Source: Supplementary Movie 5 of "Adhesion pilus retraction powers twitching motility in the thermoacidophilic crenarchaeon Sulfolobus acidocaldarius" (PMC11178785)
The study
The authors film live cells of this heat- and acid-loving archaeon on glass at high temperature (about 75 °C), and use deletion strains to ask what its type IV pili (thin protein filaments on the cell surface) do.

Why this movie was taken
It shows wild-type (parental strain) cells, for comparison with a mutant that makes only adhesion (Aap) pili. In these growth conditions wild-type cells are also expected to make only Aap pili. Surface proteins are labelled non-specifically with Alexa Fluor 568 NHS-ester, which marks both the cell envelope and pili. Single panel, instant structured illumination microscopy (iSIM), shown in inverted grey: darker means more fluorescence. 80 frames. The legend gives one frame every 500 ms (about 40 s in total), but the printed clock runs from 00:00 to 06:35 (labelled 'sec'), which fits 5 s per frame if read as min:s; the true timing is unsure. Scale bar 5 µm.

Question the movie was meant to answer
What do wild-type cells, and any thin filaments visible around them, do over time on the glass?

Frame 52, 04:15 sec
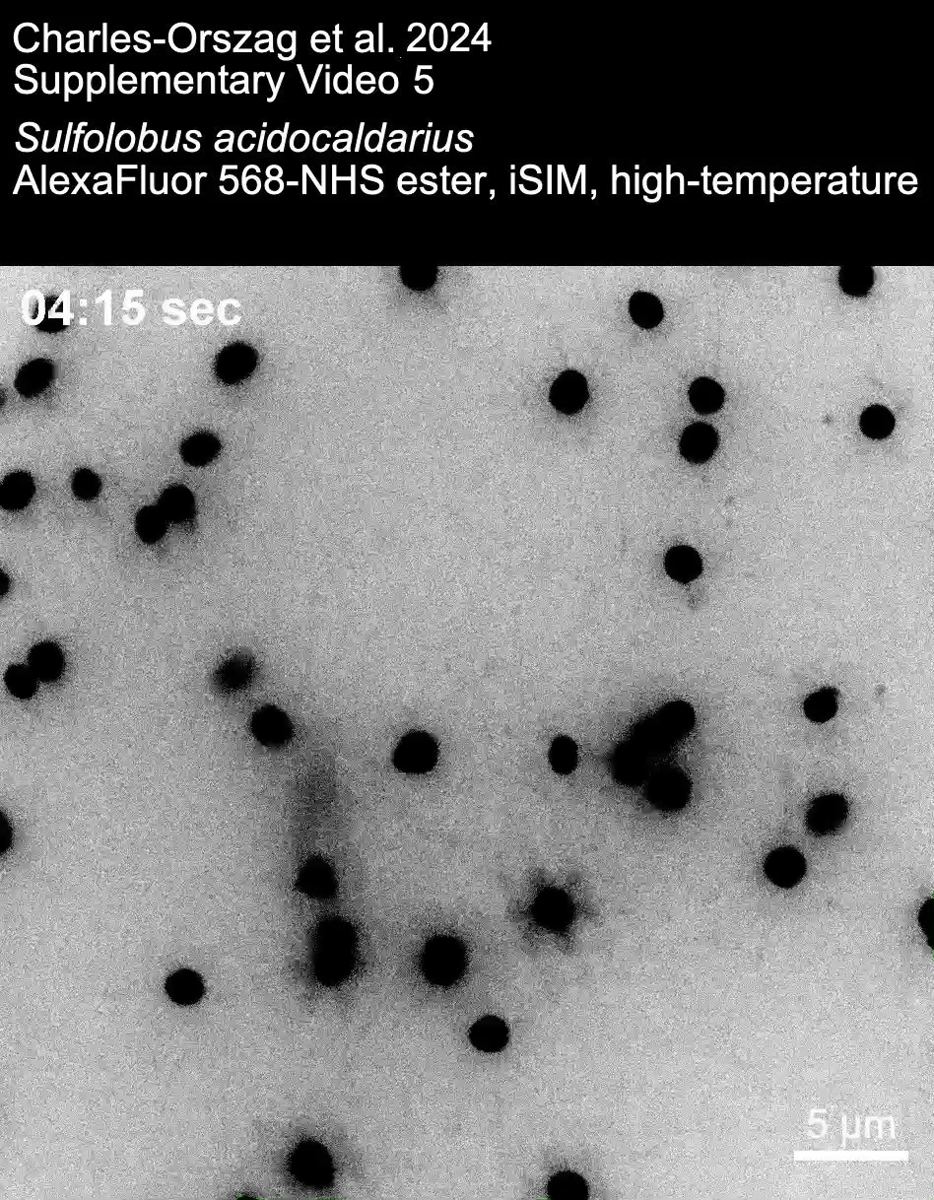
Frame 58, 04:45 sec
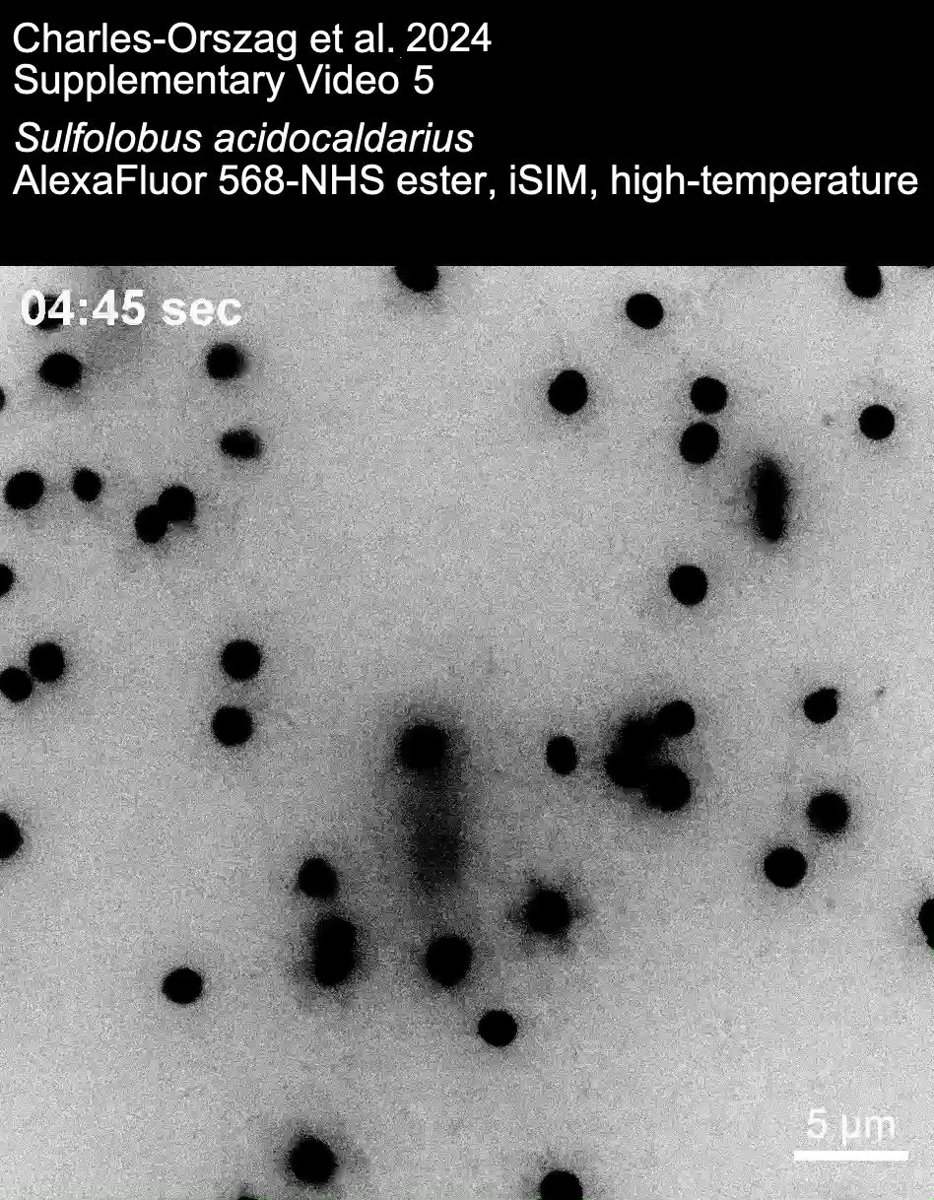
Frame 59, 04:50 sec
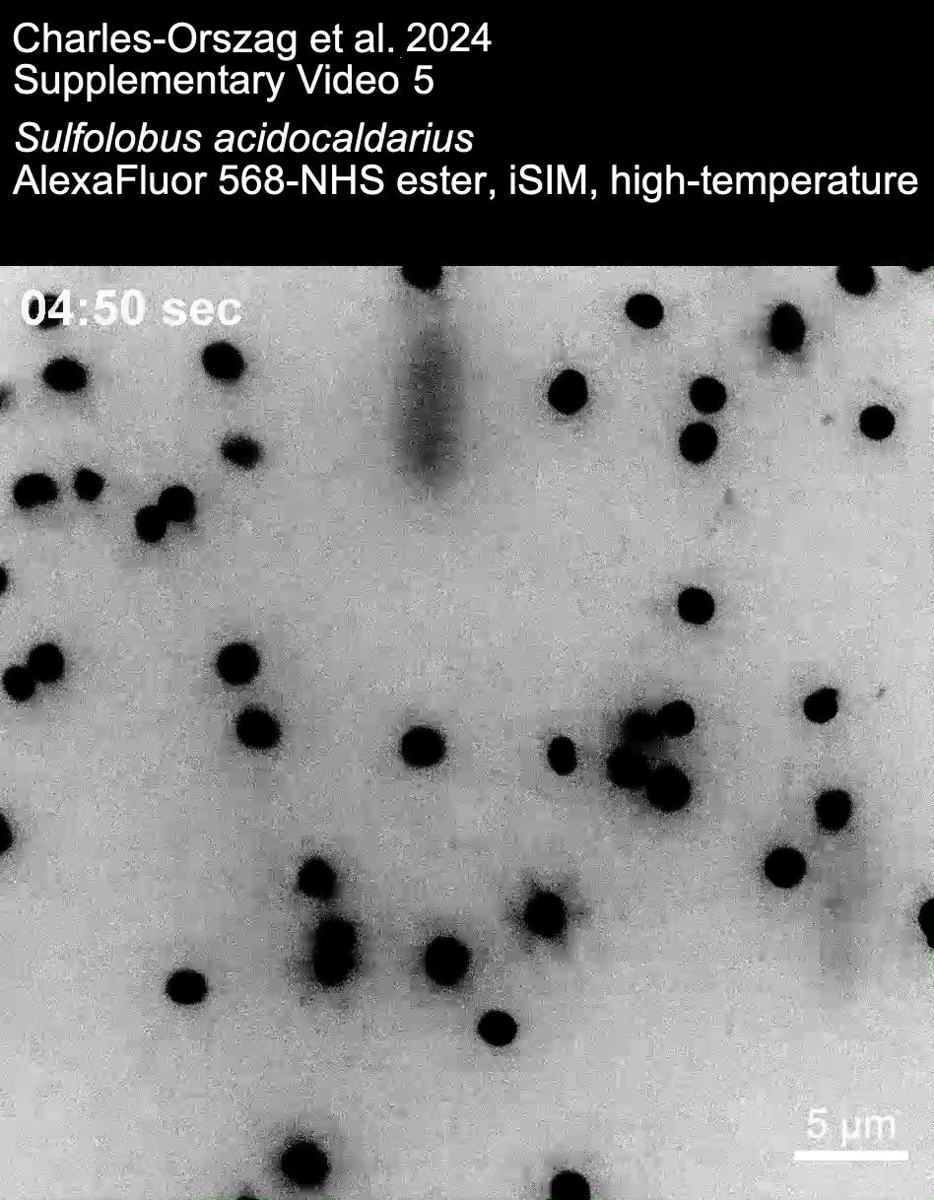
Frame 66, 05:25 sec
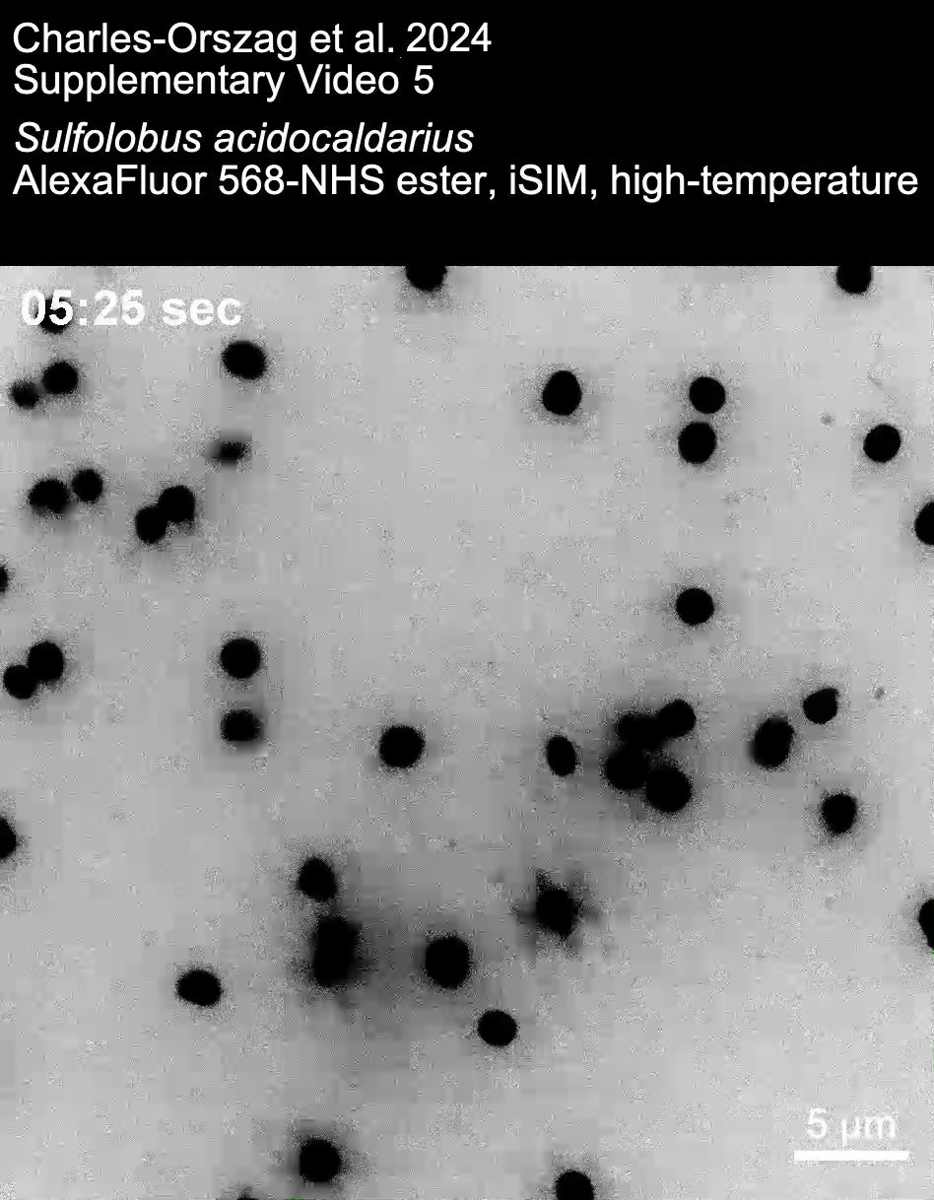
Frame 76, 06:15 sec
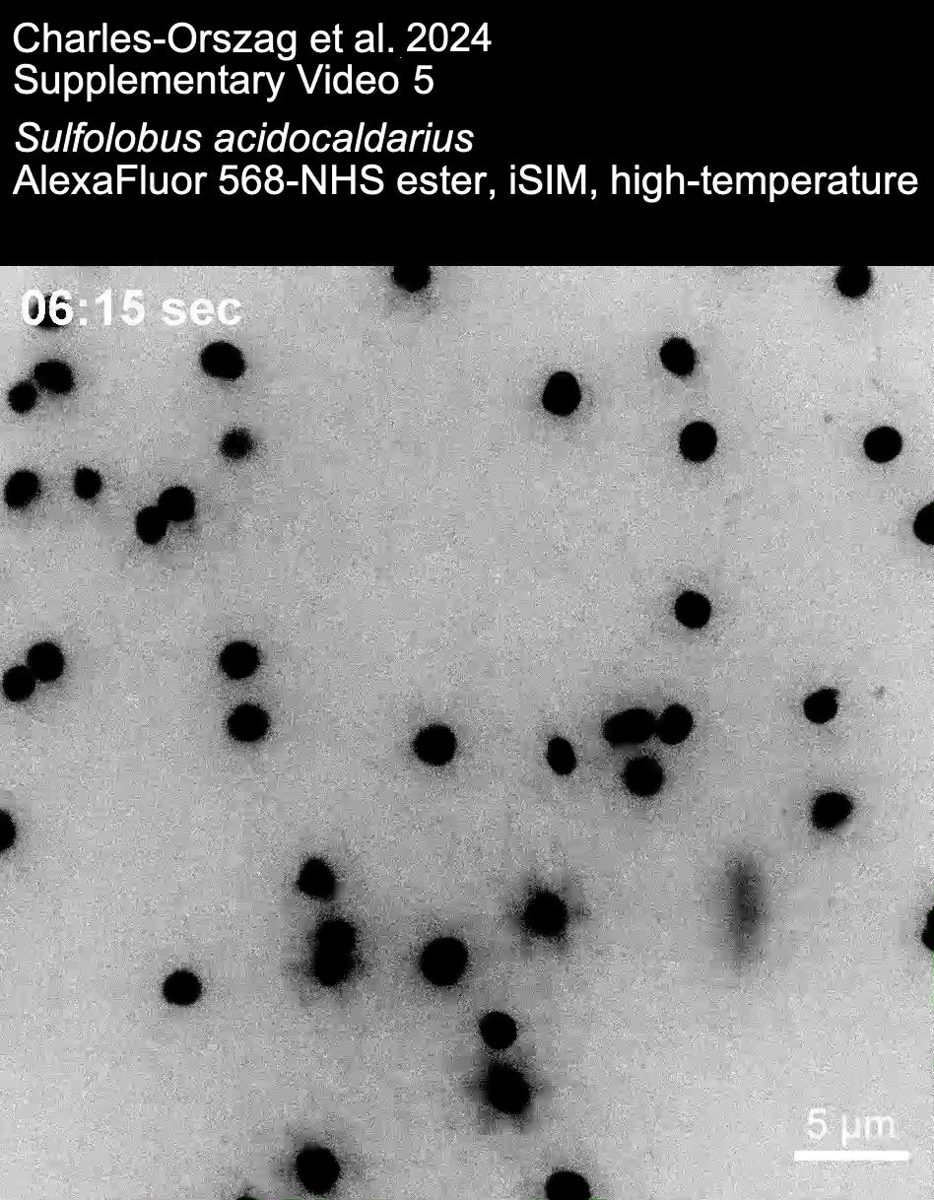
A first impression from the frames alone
A cell moves upstream along its curved process, stops at the far end and stays there. Seen: long fixed, the cell moves about 2 µm against the free-cell direction over frames 57-59, ends where the process's far end had been, and holds there to the end. Inference: shortening of a tip-anchored pilus accounts for path, direction and stopping point. The process had been curved rather than straight, which suggests it was not strongly stretched and so weakens simple elastic recoil, although a second unseen taut filament could have recoiled. The filament cannot be followed during the move. Established background: archaea lack an obvious counterpart of the bacterial retraction ATPase, so a real retraction would matter.

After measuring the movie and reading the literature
Cell jumps to its filament's far end
One heat-loving microbe that had sat still jumped about 2 micrometres along the line of a thin surface filament and stopped where its tip had been, which fits the source paper's main claim of pilus retraction, although the filament faded from view before the jump.

The decisive test, following the filament while the cell moves, came out against certainty. The filament was clear in frames 51-53 (z = 12.2) but indistinguishable in 54-56 (z = 1.9), before the main jump and while the cell was still. So retraction during the jump is inferred, not seen. Tests with pilin-specific label, pilus-less cells or ATP depletion cannot be run on these files.

The movement itself is real, in one cell. It stayed within 0.2 px SD for 50 frames, with a process at 76-80 degrees in every averaged window up to frame 53 and a tip near (693, 611). At frame 51 the cell stepped about 0.3 µm toward that tip; the tip stayed put, so the detectable filament became shorter. After a pause the cell moved about 1.9-2.0 µm over frames 57-59 at 76 degrees and stopped with its centre within about 5 px of the former tip. It remained there, jittering roughly eightfold more. One drifting cell shows free motion ran the other way; neighbours stayed still. No line is detected around the cell afterwards.

Retraction of an anchored pilus explains path, stopping point and the first shortening, and I put it at about 65%. Recoil, detachment or an unseen second filament remain possible. Two other isolated cells that made lasting steps showed no visible process along their path (0 of 2), so in this movie the match of process and path rests on this one cell. A free cell passed 5.7 µm away at the same time, but other passes caused no comparable jump. The reported curvature is weak in averages.

The source paper already makes the claim. It reports Aap-driven retraction without PilT, cites this movie for wild type, and plots 11 wild-type events. Supplementary Fig. 2a matches this movie by eye but shows another cell. In Movie 4 my tracking gave about 0.30 µm/s, the published mutant speed. Movie 2 shows a creeping cell that then jumps; Movie 7 was judged only by eye.

A side result concerns timing: the figure's labels match 0.5 s per frame, as do legend and Methods, not the printed clock. The jump then ran at about 1.7-2.0 µm/s, near the plotted wild-type mean of about 2.1, whereas the text states 0.3. Which is wrong cannot be told from these files.

As biology this is one further, incomplete example of the paper's central claim.

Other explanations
1) Elastic recoil of this or an unseen taut filament after another attachment broke: about 15%. For: pause, line lost, sudden jump, looser hold. Against: recoil of a micrometre cell in water should last milliseconds (inference), whereas the move took about two frames; reaching the anchor needs near-total shortening.
2) The visible filament detached, buckled or stayed under the cell, or a second unseen filament pulled: about 15%. For: the line disappeared while the cell was still. Against: nothing detectable protrudes afterwards; the end point match. Filament hidden beneath the cell, out of focus or lost to compression is not excluded.
3) Flow or tug by a passing cell: about 4%. One did pass 5.7-5.8 µm away in frames 57-58, a real coincidence, but going the opposite way; passes at 24-26 and 70-73 (down to 2.6 µm) caused no comparable jump.
4) Compression, stage or tracking artefact: about 1%.

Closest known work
PMC11178785 (source, opened): nearest; same strain, movie and phenomenon, another cell illustrated. What is left as new: only one more example. PMC8383144 (opened): earlier saltatory motility in S. acidocaldarius, independent of suspended-cell movement; pili not labelled. PMC11178815 (opened): Aap structure and PilT-less retraction discussed. PMC12393216 (opened): Thermus moving upstream with type IV pili and PilT1; bacterial, sustained, imposed flow.

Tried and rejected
Upstream bias: 3 of 13 detected lasting steps were mainly along the flow axis, all upstream, but two are this cell's own; too few, and Supplementary Fig. 2a shows a pull the other way. Process-along-path in other isolated cells: 0 of 2 measurable. Passing-cell trigger: other passes had no such effect. Timing from blur: streaks about 120 px against steps of about 160 px per frame would imply exposures of seconds at 5 s per frame, favouring 0.5 s, but exposure is not stated. Fixed tip-patch darkness at 54-56 (about -20) was not used: the cell's halo had moved closer. Curvature as evidence against stretch: weak. Movie 7 tracking failed.

